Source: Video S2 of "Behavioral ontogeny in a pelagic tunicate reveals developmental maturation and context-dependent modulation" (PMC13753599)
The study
The authors film Oikopleura dioica larvae, juveniles and adults (inside or outside their filter-feeding house), track body parts with DeepLabCut, and compare posture, locomotion and use of space across the life cycle.

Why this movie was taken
It is the example recording of the juvenile stage. Animals come from a wild-derived culture, are untreated and unlabelled, and were recorded at 16-18 h post-fertilization in a circular agarose arena filled with filtered sea water (10 mm diameter, 3 mm deep). Imaging is monochrome under 850 nm infrared LEDs, so grey level reports no marker. It is a single top view of the arena. Original recordings were 30 frames/s for 10 min; the excerpt's duration and playback speed are not stated, and many frames in the file are repeats. There is no clock or scale bar; the paper's calibration is 11.56 µm/pixel, not confirmed for this file.

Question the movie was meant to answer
How do juveniles move, what do their bodies and tails do, and which parts of the arena do they visit?

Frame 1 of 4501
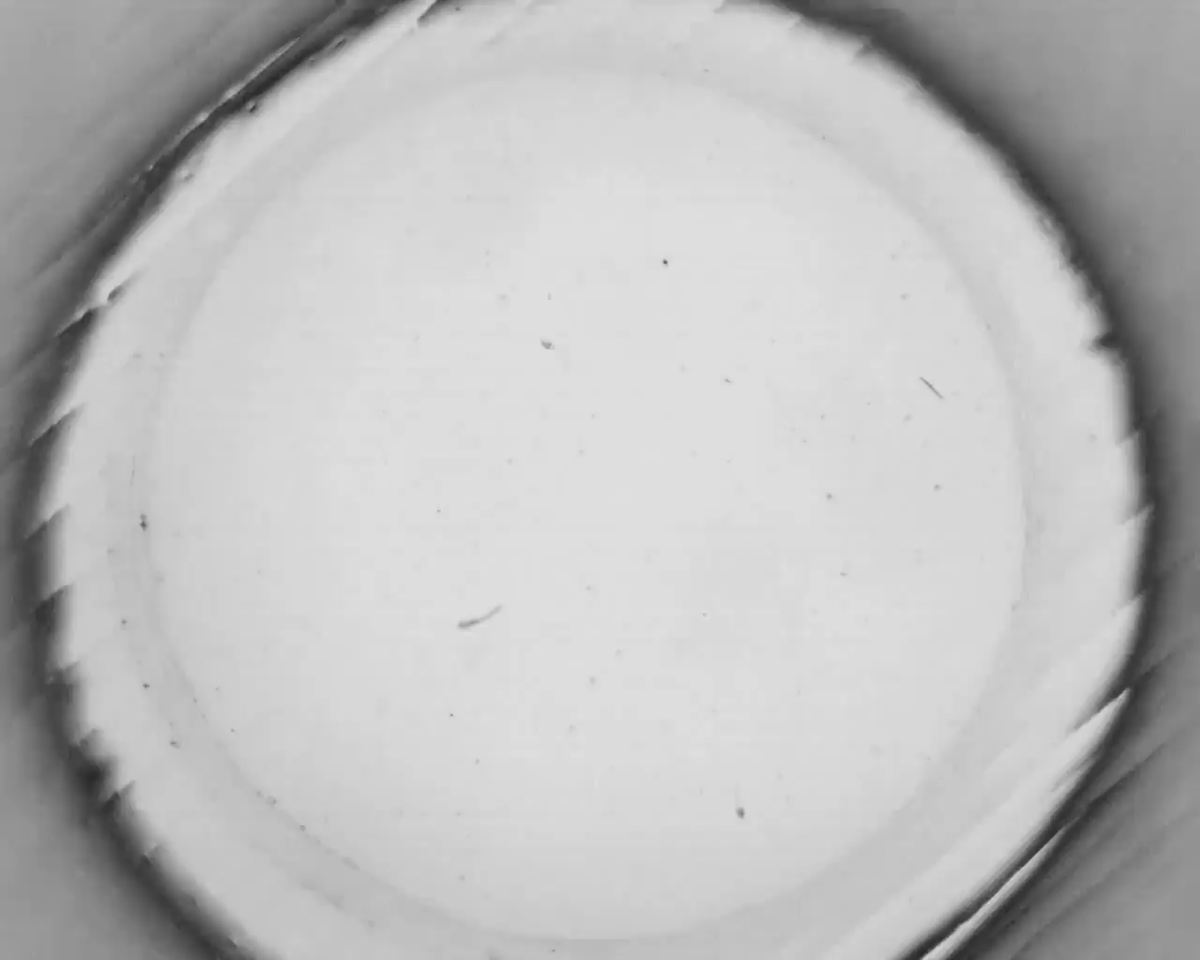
Oikopleura dioica is a tunicate that keeps its tail for life. The trunk carries the brain with its gravity-sensing statocyst, the pharynx and gut, and the oikoplastic epithelium that secretes the filter-feeding house. The tail is the motor: a notochord acts as an elastic rod, two bands of muscle contract alternately along it (PMC10688231), and a caudal ganglion and nerve cord drive the rhythm. In other work the tail shift comes at about 10 h after fertilization at 20 °C, after which juveniles expand a house and feed (PMC7921577). These 16-18 h juveniles are therefore probably some hours past that switch, with the tail able both to swim and to pump water. The recording asks how they posture, swim and use the arena.

The best candidate juvenile lies in open water, with a thicker trunk-like end and a slender, gently curved tail, roughly 0.55 mm long if the sharp inner ring is the edge of the 10 mm floor, which agrees with the paper's calibration. A small bent body above it and a compact dark body toward the lower wall, with a faint streak leading away, could be other juveniles whose tails are beating or are seen partly end-on. A thin, straight rod near the opposite wall could be an animal or a fibre. No inflated house is recognisable, though a transparent one could escape notice. One frame cannot show who is swimming; movement will separate animals from particles.

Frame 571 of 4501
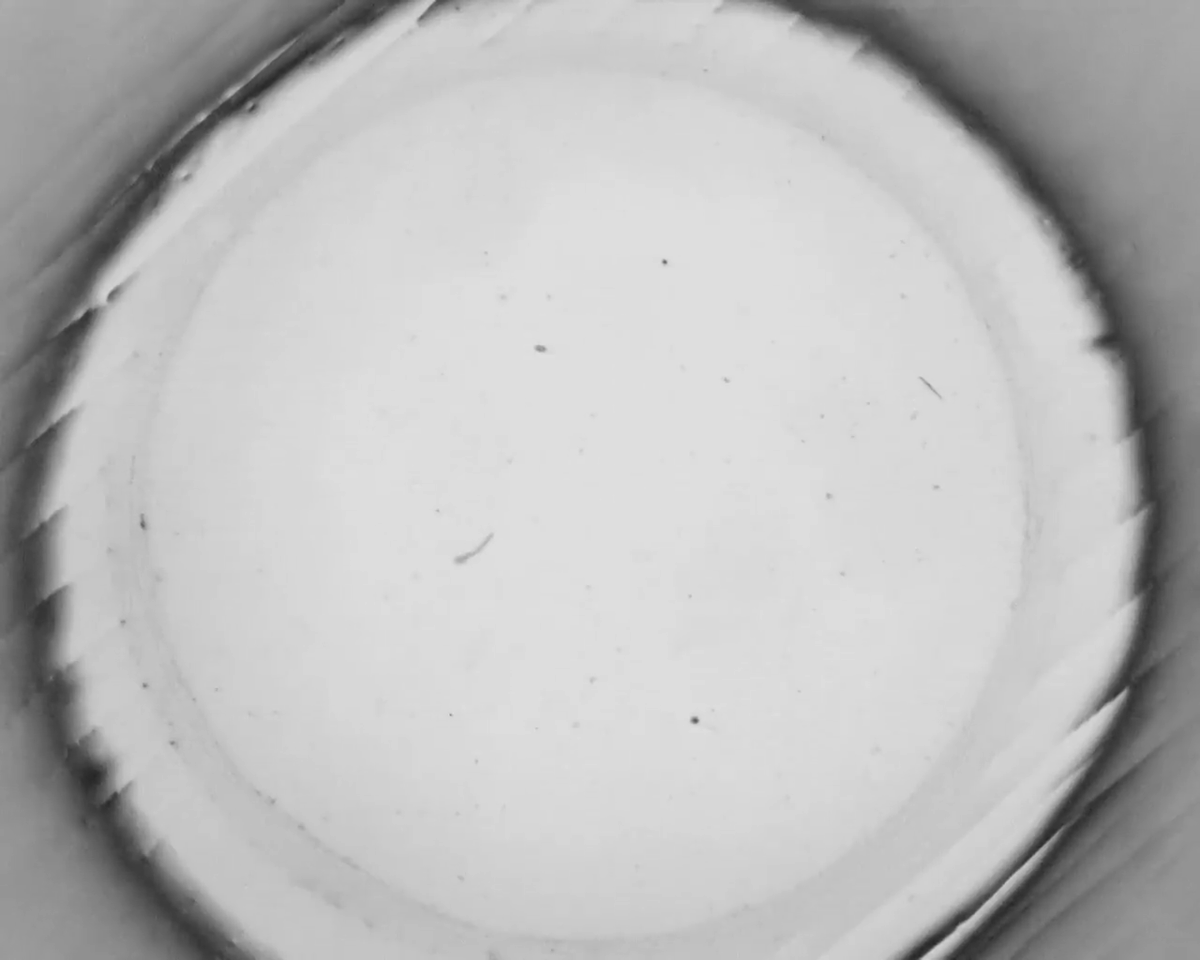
The juveniles swim in short, looping bouts separated by long holds, so the tail motor works intermittently. The long-bodied animal fires two bouts of about 24-32 file frames. In each it travels more than 2 mm with its body bent into S- and C-shapes, as an active bending wave driven by the muscle bands would produce, yet it lands only about 0.4 mm from where it set off, nearly straight and facing a new way. Much of the thrust goes into circling, and it ends about 0.75 mm from its first position. The beat rate is not resolved.

Two compact bodies also behave like juveniles. The one near the lower wall moves about 1.8 mm, parks, then travels about 1.9 mm back across open water. The other, above the long animal, is already moving at the start and stops about 0.7 mm away with a slender tail in view. That tail fades over some 70 frames while the trunk stays put; later a 1.9 mm swim brings the animal back nearly to where it began. A tail tilting out of the focal plane at rest therefore fits better than blur from fast beating. The long-bodied and upper animals overlap in one bout, but they take different paths and nearby specks stay put, which favours self-propulsion over a shared current. The straight rod never moves and is probably a fibre.

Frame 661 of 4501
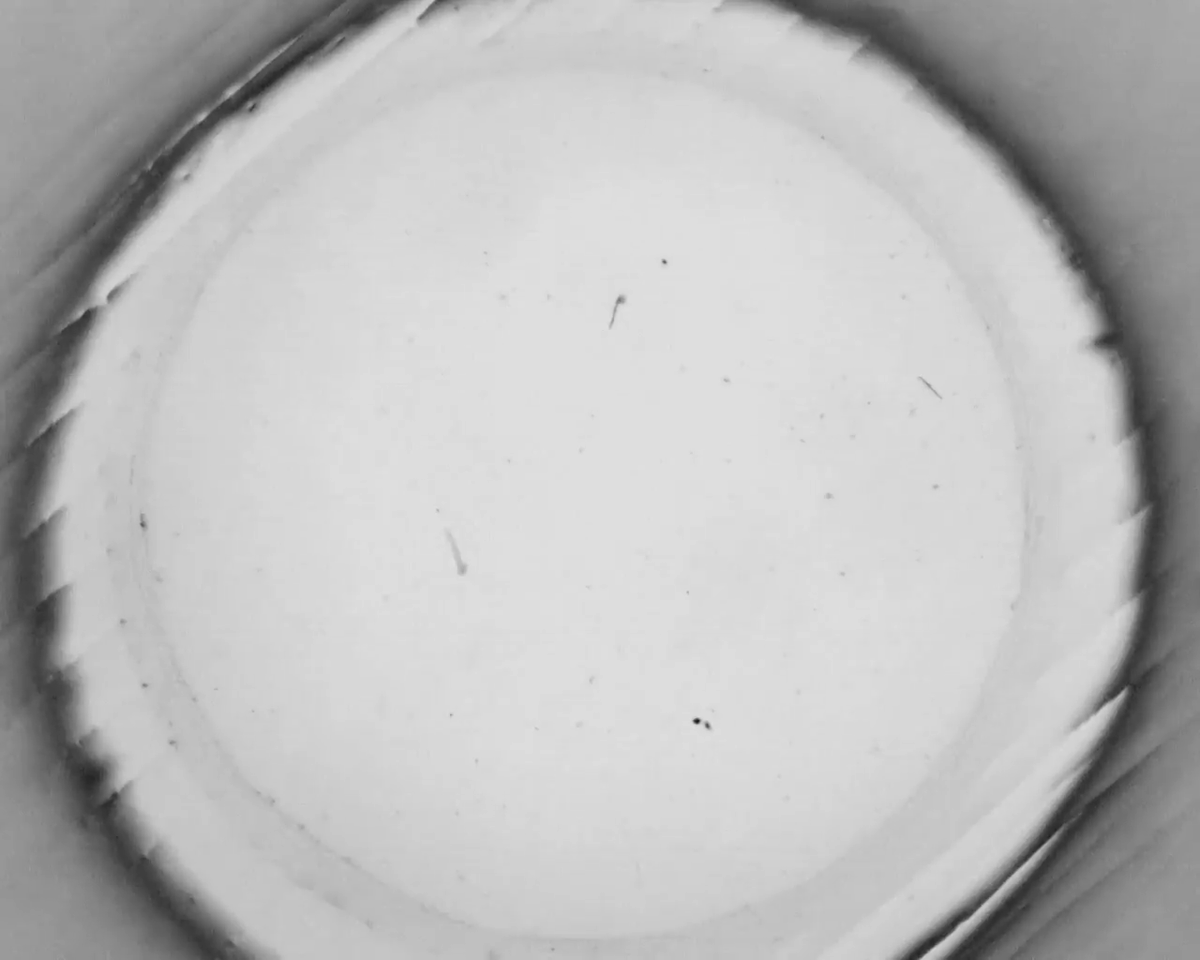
The upper juvenile and the long-bodied one both swim, and their bouts overlap. The upper one travels about 2 mm with its tail arched mid-bout and parks about 1 mm from its start as a rounded trunk with a slender, almost straight tail, about 0.45 mm in all. Its tail had been hidden from above while it was parked, probably pointing along the viewing axis. The motor switched on briefly and then stopped; probably the muscle bands relaxed and the notochord's elasticity straightened the tail, although individual beats are not resolved.

The long-bodied juvenile bends into a U and swims a tight loop of at least 2.2 mm, then comes to rest within about 0.2 mm of where it began, almost straight, with its body axis turned roughly 70°. Strong bending here does propel the animal; the circular path, not a lack of thrust, leaves it almost in place.

The juvenile near the lower wall stays parked, but the faint streak beside it slowly darkens into a compact second body. That gradual change fits a tail tilting or coming into focus, or a separate object settling nearby, better than rapid beating.

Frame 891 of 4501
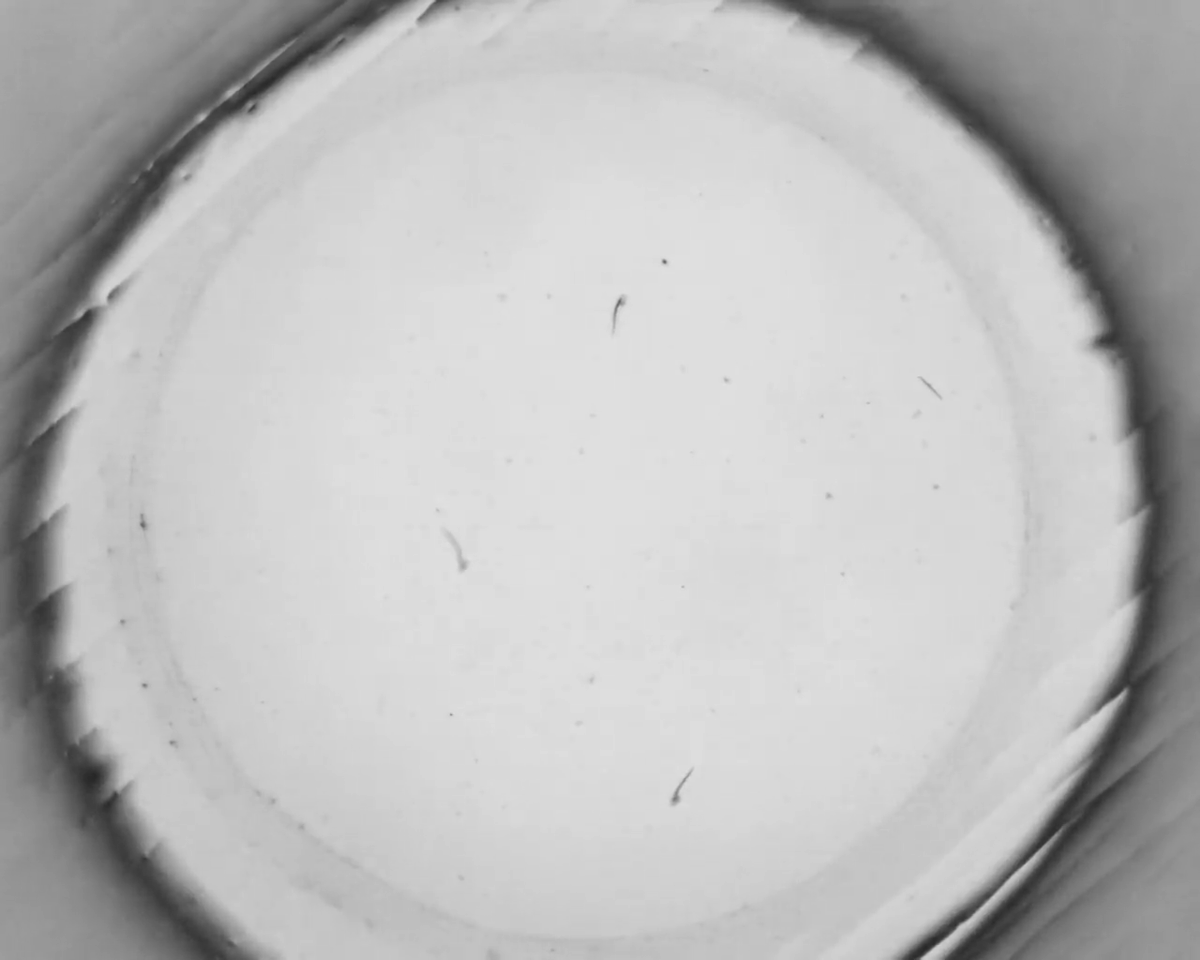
The juvenile near the lower wall shows that its compact form was a matter of orientation. While it stays in place, the second body beside it draws in until the two almost merge. The animal then relocates about 0.9 mm and leaves nothing behind, so that second body was most likely its own tail and not a separate object settling nearby.

Once parked again, it shows a rounded trunk with a short, straight tail that lengthens steadily in view, giving a total length of about 0.33 mm at first and about 0.5 mm by the end, with the trunk nearly still. A tail cannot grow that fast, so the resting body is probably tilting slowly into the horizontal plane as it sinks or rebalances. Slow unbending of the tail is less likely.

The other two juveniles remain parked, and their tails slowly curve more. The long-bodied one keeps its visible length near 0.56 mm meanwhile, so its tail is probably bending through weak muscle tone and not merely tilting. No tail beats are resolved.

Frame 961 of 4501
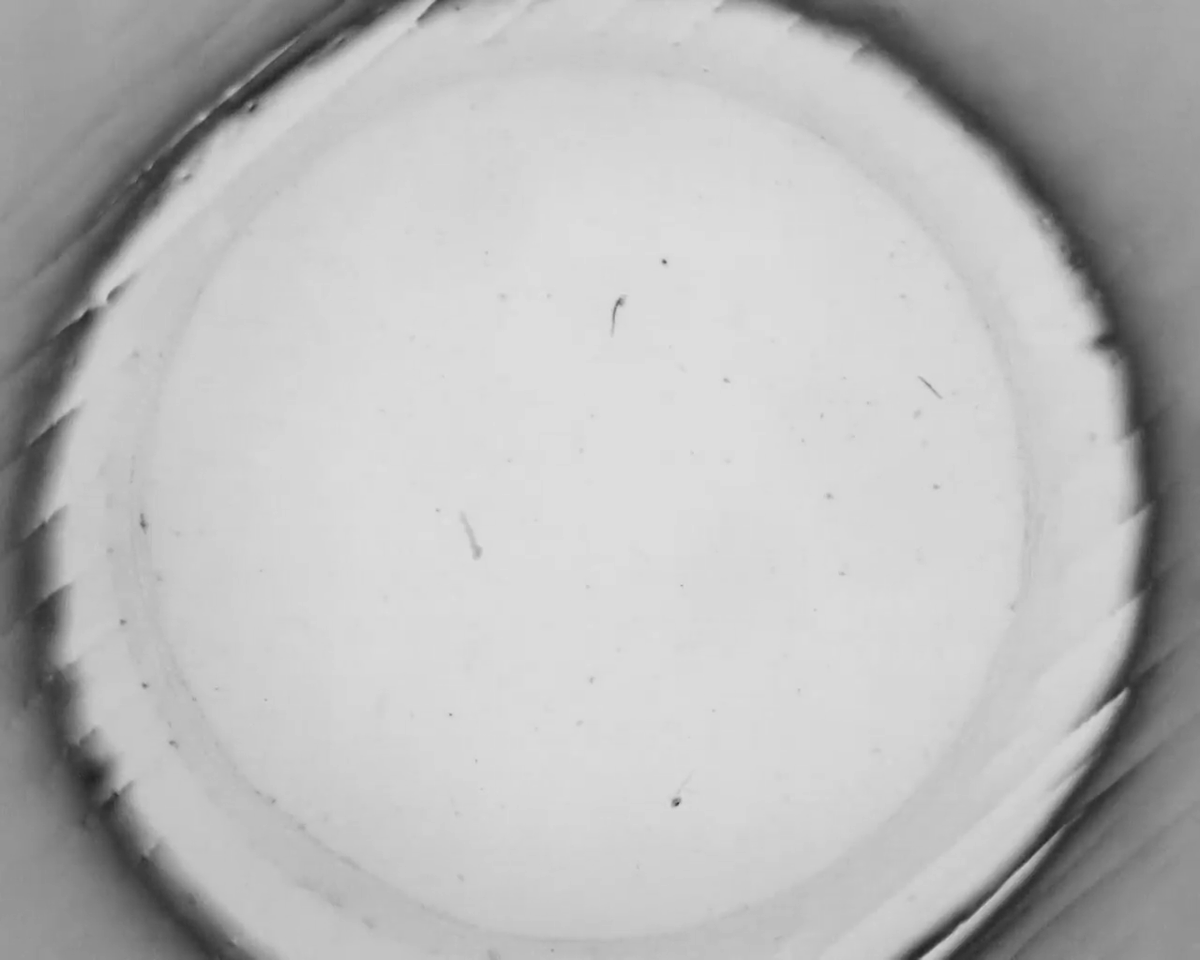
The long-bodied juvenile fires another brief bout while the other two stay parked. It holds still at first, then within about 24 frames swims an out-and-back loop of some 2.4 mm that takes it about 0.9 mm away with its body bent, and it ends within roughly 0.2 mm of its starting place, now almost straight. The muscle bands probably relaxed as the bout ended, letting the elastic notochord straighten the tail. This bout produced real displacement, but little net use of new space. Individual beats remain unresolved.

The juvenile near the lower wall reverses its earlier change: its trunk stays in place and becomes a compact dark spot while the tail gradually fades to a faint streak. The resting body is probably tipping back toward the vertical, carrying the tail out of focus. Sinking alone no longer explains its slow posture changes well; passive rebalancing or weak tail activity fits better, though one top view cannot separate them.

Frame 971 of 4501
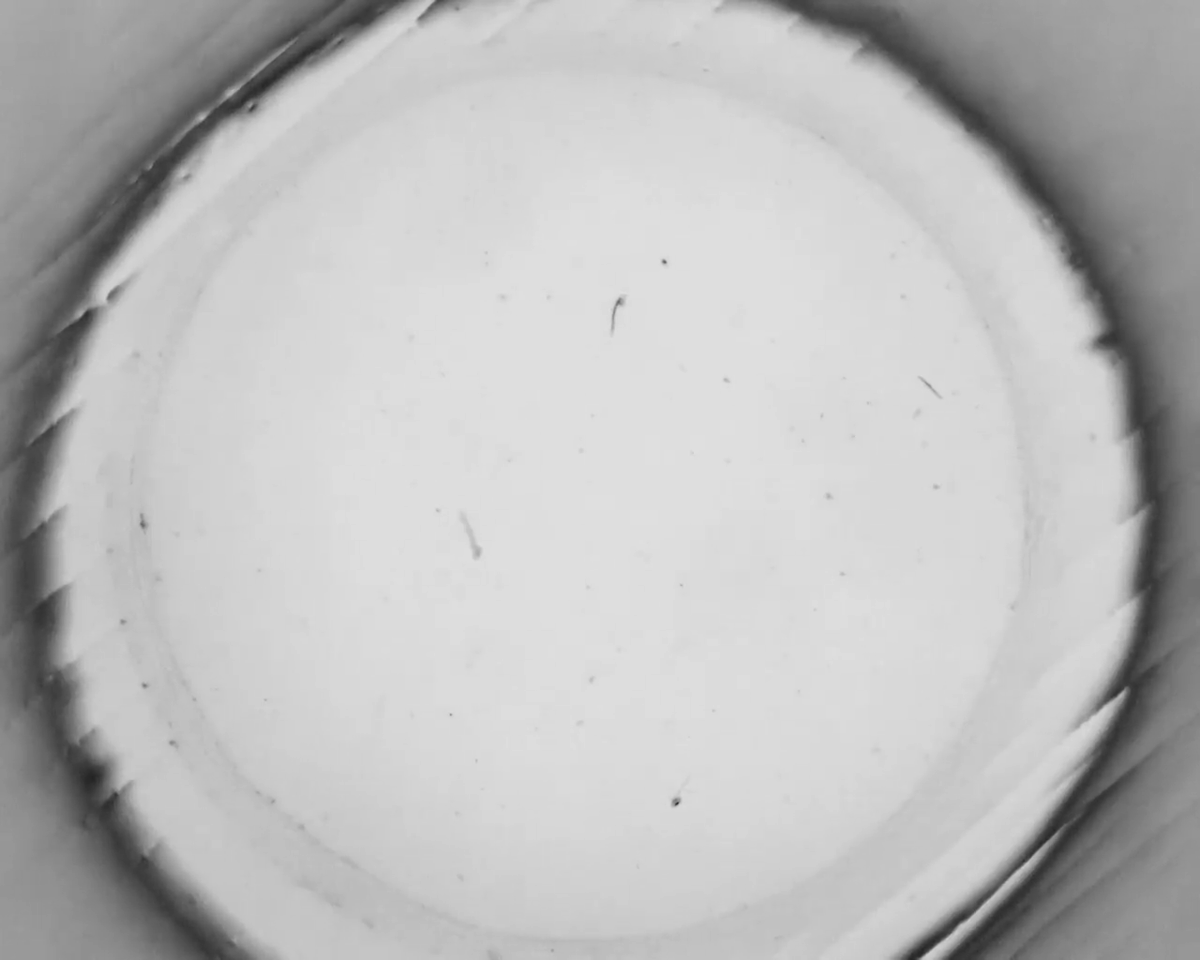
All three juveniles stay parked over this short interval, with no swimming bout and no posture change beyond frame-to-frame flicker. The long-bodied animal stays almost straight where its out-and-back loop ended, so its tail motor probably has gone quiet again, leaving the elastic notochord to hold the tail extended. The upper juvenile keeps its gently curved tail, and the one near the lower wall stays compact, with its tail only a faint streak.

The long-bodied juvenile looks paler and softer-edged than the upper one although both are still, so motion blur is unlikely. It probably rests at a different depth in the 3 mm of water, and its last bout may have included vertical travel that this top view cannot measure. Neither animal's sharpness changes noticeably here, so there is no sign of rapid sinking, though the interval is too short to rule out slow drift.

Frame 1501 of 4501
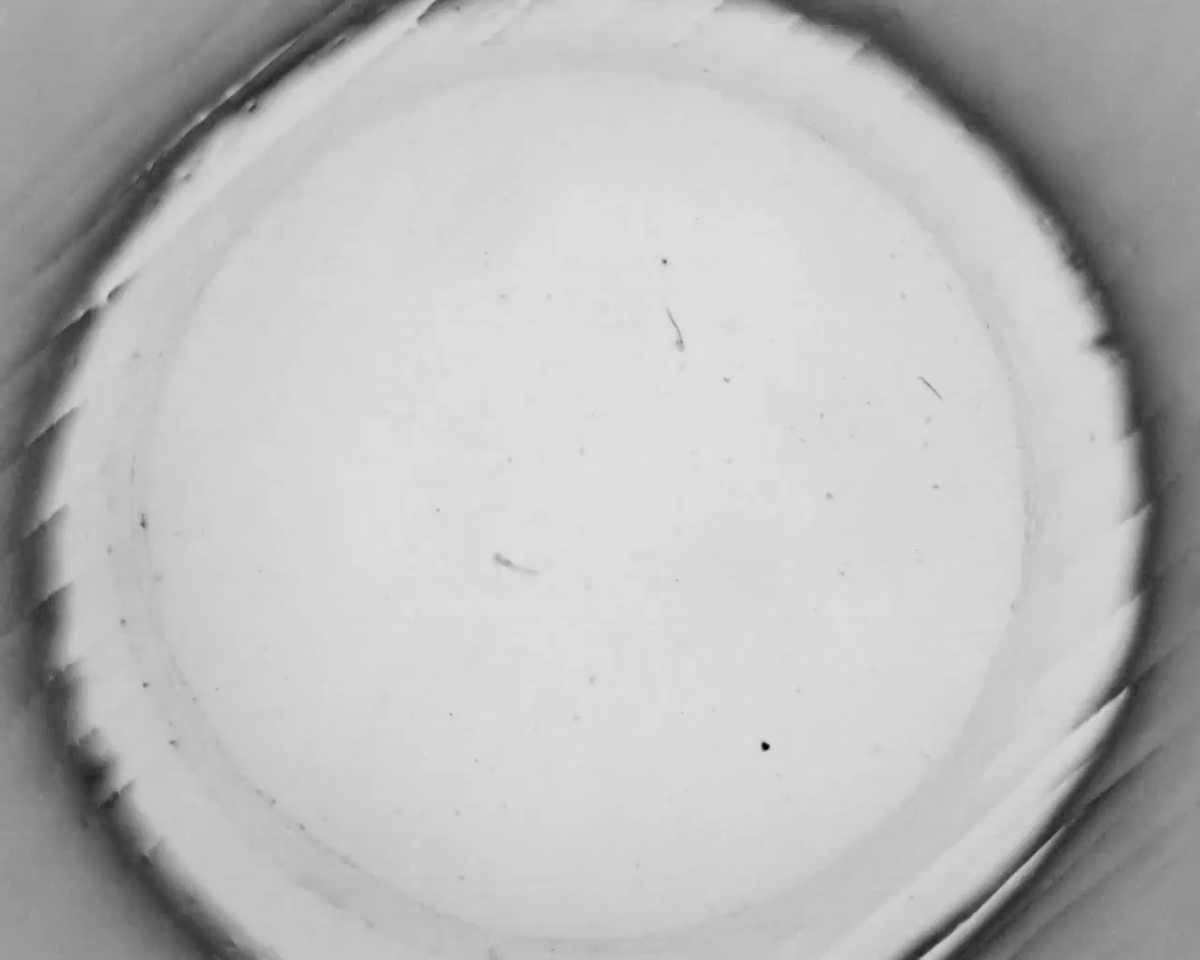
All three juveniles swim again, and their bouts now fall in two close groups. In the first, the lower animal goes, then the upper one gives a small twitch and the long-bodied one starts, all within about 35 frames; in the second, the upper and long-bodied bouts overlap. The lower animal does not join the second group, so a shared trigger is not required, though this stretch alone cannot exclude one.

The upper juvenile begins with two quick bouts that take it about 0.75 mm and reverse its tail. Later it swims a loop of about 1.4 mm back to almost the same place, which leaves its body turned by some 30-45°. The long-bodied juvenile swims two loops of more than 2.2 mm each with its body hooked and S-shaped; the first ends 0.2 mm from its start, the second about 0.5 mm away with the body turned about 110°. Strong tail bends steer as well as propel it, and the notochord probably helps it re-straighten.

The lower juvenile travels about 1.2 mm and first shows its tail extended. It then becomes a faint compact spot that darkens gradually without moving sideways. It has probably tipped vertical, perhaps trunk-down if the trunk is denser, and then drifted into focus. All three remain in open water, and no beat rate is resolved.

